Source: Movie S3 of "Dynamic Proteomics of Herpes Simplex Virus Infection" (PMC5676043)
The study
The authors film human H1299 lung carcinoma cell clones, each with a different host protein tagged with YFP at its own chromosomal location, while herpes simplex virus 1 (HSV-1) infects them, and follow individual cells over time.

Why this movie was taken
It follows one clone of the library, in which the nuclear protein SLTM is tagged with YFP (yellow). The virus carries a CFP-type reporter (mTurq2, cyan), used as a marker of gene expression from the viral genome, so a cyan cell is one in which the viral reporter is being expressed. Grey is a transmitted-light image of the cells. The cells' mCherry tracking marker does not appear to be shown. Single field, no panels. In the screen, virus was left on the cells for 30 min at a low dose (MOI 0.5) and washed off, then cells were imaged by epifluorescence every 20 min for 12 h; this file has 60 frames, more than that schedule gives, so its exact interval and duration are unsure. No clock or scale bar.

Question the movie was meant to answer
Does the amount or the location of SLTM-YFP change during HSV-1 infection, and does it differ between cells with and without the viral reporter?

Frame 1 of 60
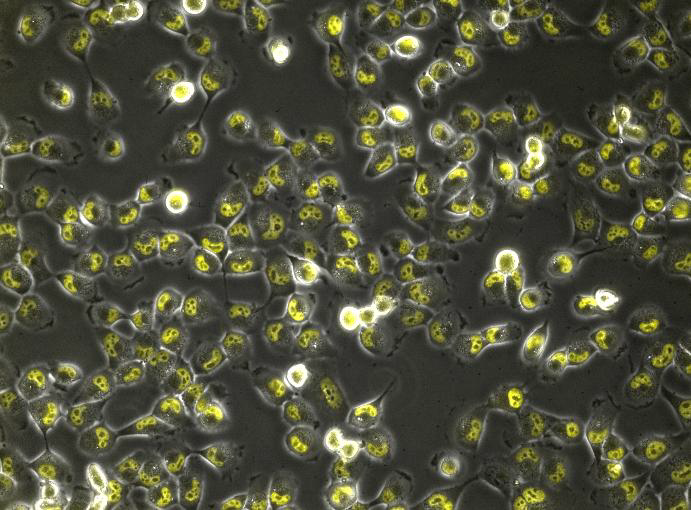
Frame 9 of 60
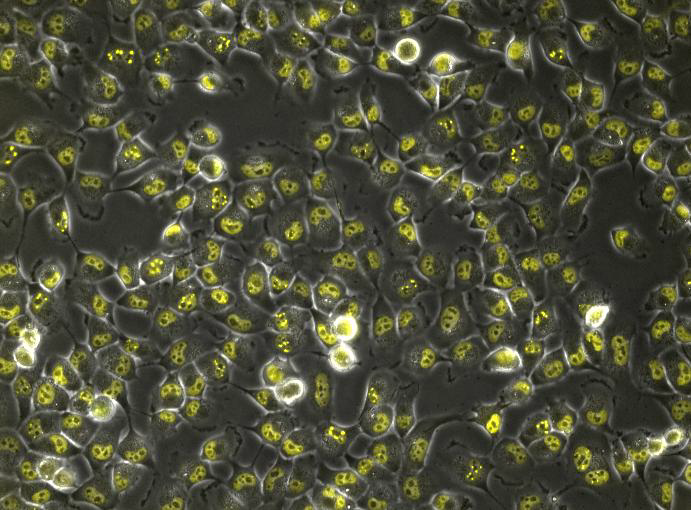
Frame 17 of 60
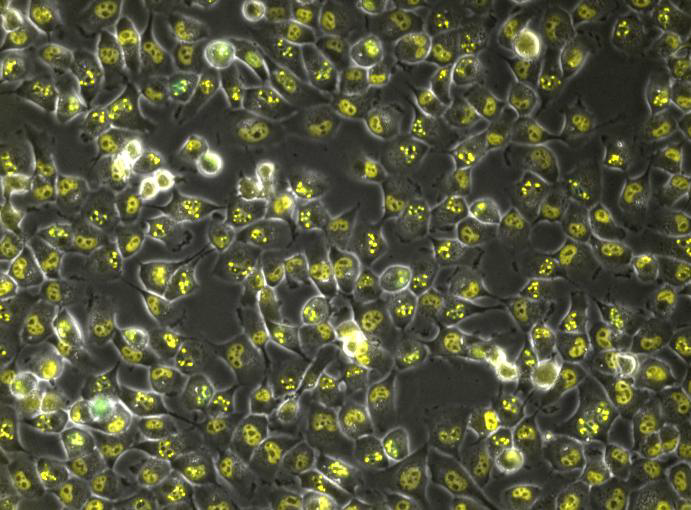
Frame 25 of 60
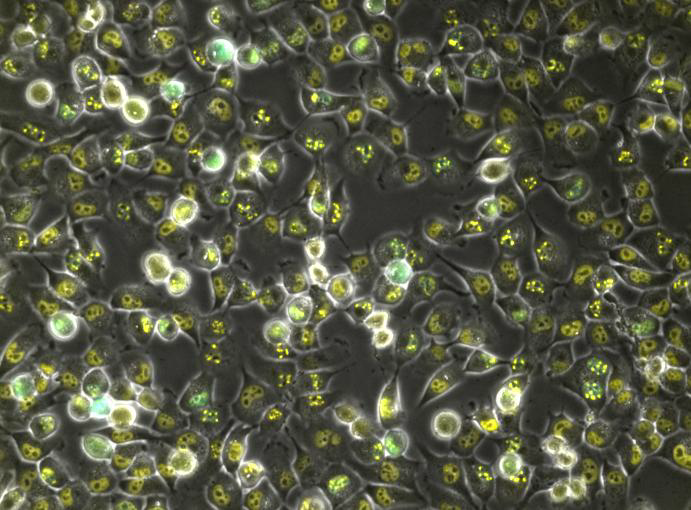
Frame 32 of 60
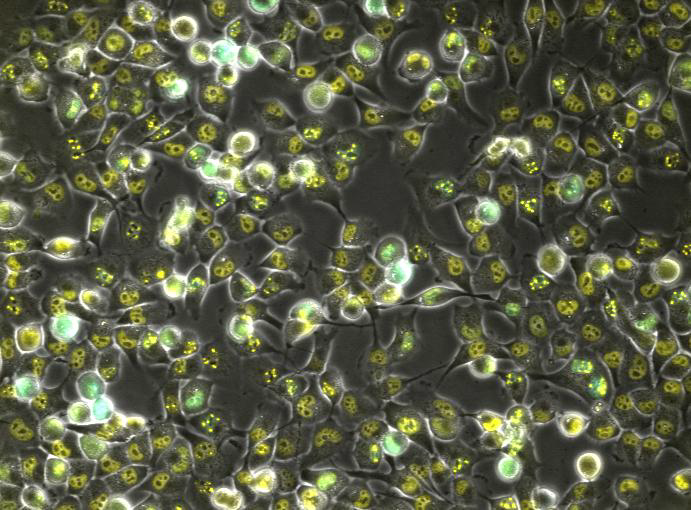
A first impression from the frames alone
SLTM condenses into foci several frames before the viral reporter is detectable. Seen: nuclei with even SLTM and nucleolar holes become clusters of bright dots with depleted nucleoplasm. mTurq2 fills some of the same nuclei only later; the notes measured a lead of three to six frames in three followed cells. Inference: the trigger is an incoming or immediate-early viral activity, or a host response to it, rather than late replication. Established: HSV-1 reorganises splicing speckles, and SAFB relatives can enter stress bodies. The background predicts a possible change of location but not that it would come first. Reporter maturation and detection threshold could account for part of the lead.

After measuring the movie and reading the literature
Host nuclear protein clumps before viral reporter shows
In most scored cells infected with herpes simplex virus, the nuclear protein SLTM gathers into bright dots a few frames before the virus's cyan reporter becomes visible in the same nucleus, which the source paper's own Figure 7 already shows and links to the early viral protein ICP0.

SLTM, a relative of the RNA- and chromatin-binding protein SAFB, normally fills the nucleus and spares the nucleoli. In this film many flat nuclei switch, mostly between frames 9 and 20, to a few bright dots on dim nucleoplasm, and many turn cyan only later. The first reader saw this correctly.

Two facts limit it. When 38 clean cells are aligned on the first scored focus, a small pooled reporter excess is already present two to three frames earlier and climbs slowly afterwards; so the foci precede visible reporter, not viral expression itself. And of 65 cells that turned cyan by frame 30, 42 had an earlier scored focus, 4 a later one and 19 none; some of those without do show dots that the index missed, while others do not.

Within those limits the order holds. Where both onsets were resolved, foci came first in 41 of 47 cells, by a median of 7 frames, and in the majority at all nine threshold pairs, with median leads of 3 to 11 frames. The two events are linked: focus tracks turned cyan in 31 of 46 cases against 24 of 92 without foci. Shuffled onset times already give 77% focus-first, against 87% observed, so much of the order reflects the earlier population timing of foci. Spottiness, saturation and splices do not explain it.

In the other films SUMO2 and RPAP3 show no rise in spot index. YTHDC1 condenses, but reporter came first in 7 of 9 resolved cells. There is no mock or mutant SLTM film, so absence without virus could not be tested here.

The paper already contains the finding. Figure 7A shows an SLTM cell with foci and no visible cyan at 3 h, then cyan; Figure 7C shows the early rise only in reporter-positive cells, and Figure 5D puts the usual CFP lag at about 4 to 5 h. The text argues that redistribution precedes viral DNA replication and is mediated by an immediate-early protein, and shows that it depends on ICP0 with two mutant viruses. This supports an immediate-early trigger over late replication; it disfavours a host response without ICP0; whether ICP0 acts directly is untested. The nearest other paper opened reports ICP0-driven nuclear assemblies of TDP-43.

What is left is a count of the per-cell lead and the SLTM-then-YTHDC1 order, resting on few cells and thresholds. A mock film, and both proteins in one cell with a faster viral marker, would settle them. I score it low: real, but already shown and largely explained.

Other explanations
(a) Reporter accumulation and detection limit make most of the lead: about 70% as a contributor, compatible with the best explanation. For: threshold-dependent lead and pooled excess at -3 to 0 frames. Against it being the whole account: YTHDC1 foci mostly follow the same reporter (7 of 9), but that is another clone with other display settings. (b) Incoming virion component or host sensing with no new viral expression: about 8%. Against: ΔICP0 result. Virion-carried ICP0 is not excluded. (c) Generic stress foci, as SAFB in heat shock: about 5%. Against: CFP-negative cells in the same wells stay flat (Fig 7C). For: no mock movie, and 15 of 46 early-focus tracks did not cross the reporter threshold while tracked. (d) Foci are replication compartments: about 2%; no colocalisation with ICP4 or ICP8 (Fig 7G). (e) Independent events that merely peak at different times: about 5%; onsets correlate and focus tracks turn cyan more often, though the shuffled order is already 77% focus-first. (f) Imaging, compression or tracking artefact of the foci: about 2%.

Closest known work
PMC5676043 (source, opened): same movie, same foci, early timing and ICP0 dependence; it does not count the per-cell lead. Nearest other paper opened: PMC13710640 (passages): HSV-1 ICP0 is necessary and sufficient for early nuclear assemblies of TDP-43, another RNA-binding protein, similar to mock at 3 h and raised at 6 and 9 h; different protein, fixed cells, no SLTM in passages read. PMC13757682 (review searched, no match for SLTM, YTHDC1, SAFB, Drayman, stress bod). Abstracts only: PMC8531360 (HSV-1 redistributes speckle and paraspeckle components), PMC8124827 (SAFB granules in heat stress), PMC12262588 (ICP4 fluidises the nucleus and allows synthetic condensates to grow). Left as new: a count of the lead and the SLTM-then-YTHDC1 order, both minor.

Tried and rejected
Nuclear CV and a spot threshold of 0.45 did not separate foci because nucleolar holes score high. A fraction of focus cells that abort infection was not claimed: tracks are lost at rounding. The claim that foci precede viral expression itself was rejected: the pooled reporter is slightly raised at or before focus onset. In YTHDC1 strips at least one nucleus (52) shows spots before scored cyan, one (16) shows a bright dot long before cyan, and some cyan nuclei show no clear foci; so only the majority order is reported. Automated onset times miss some foci.

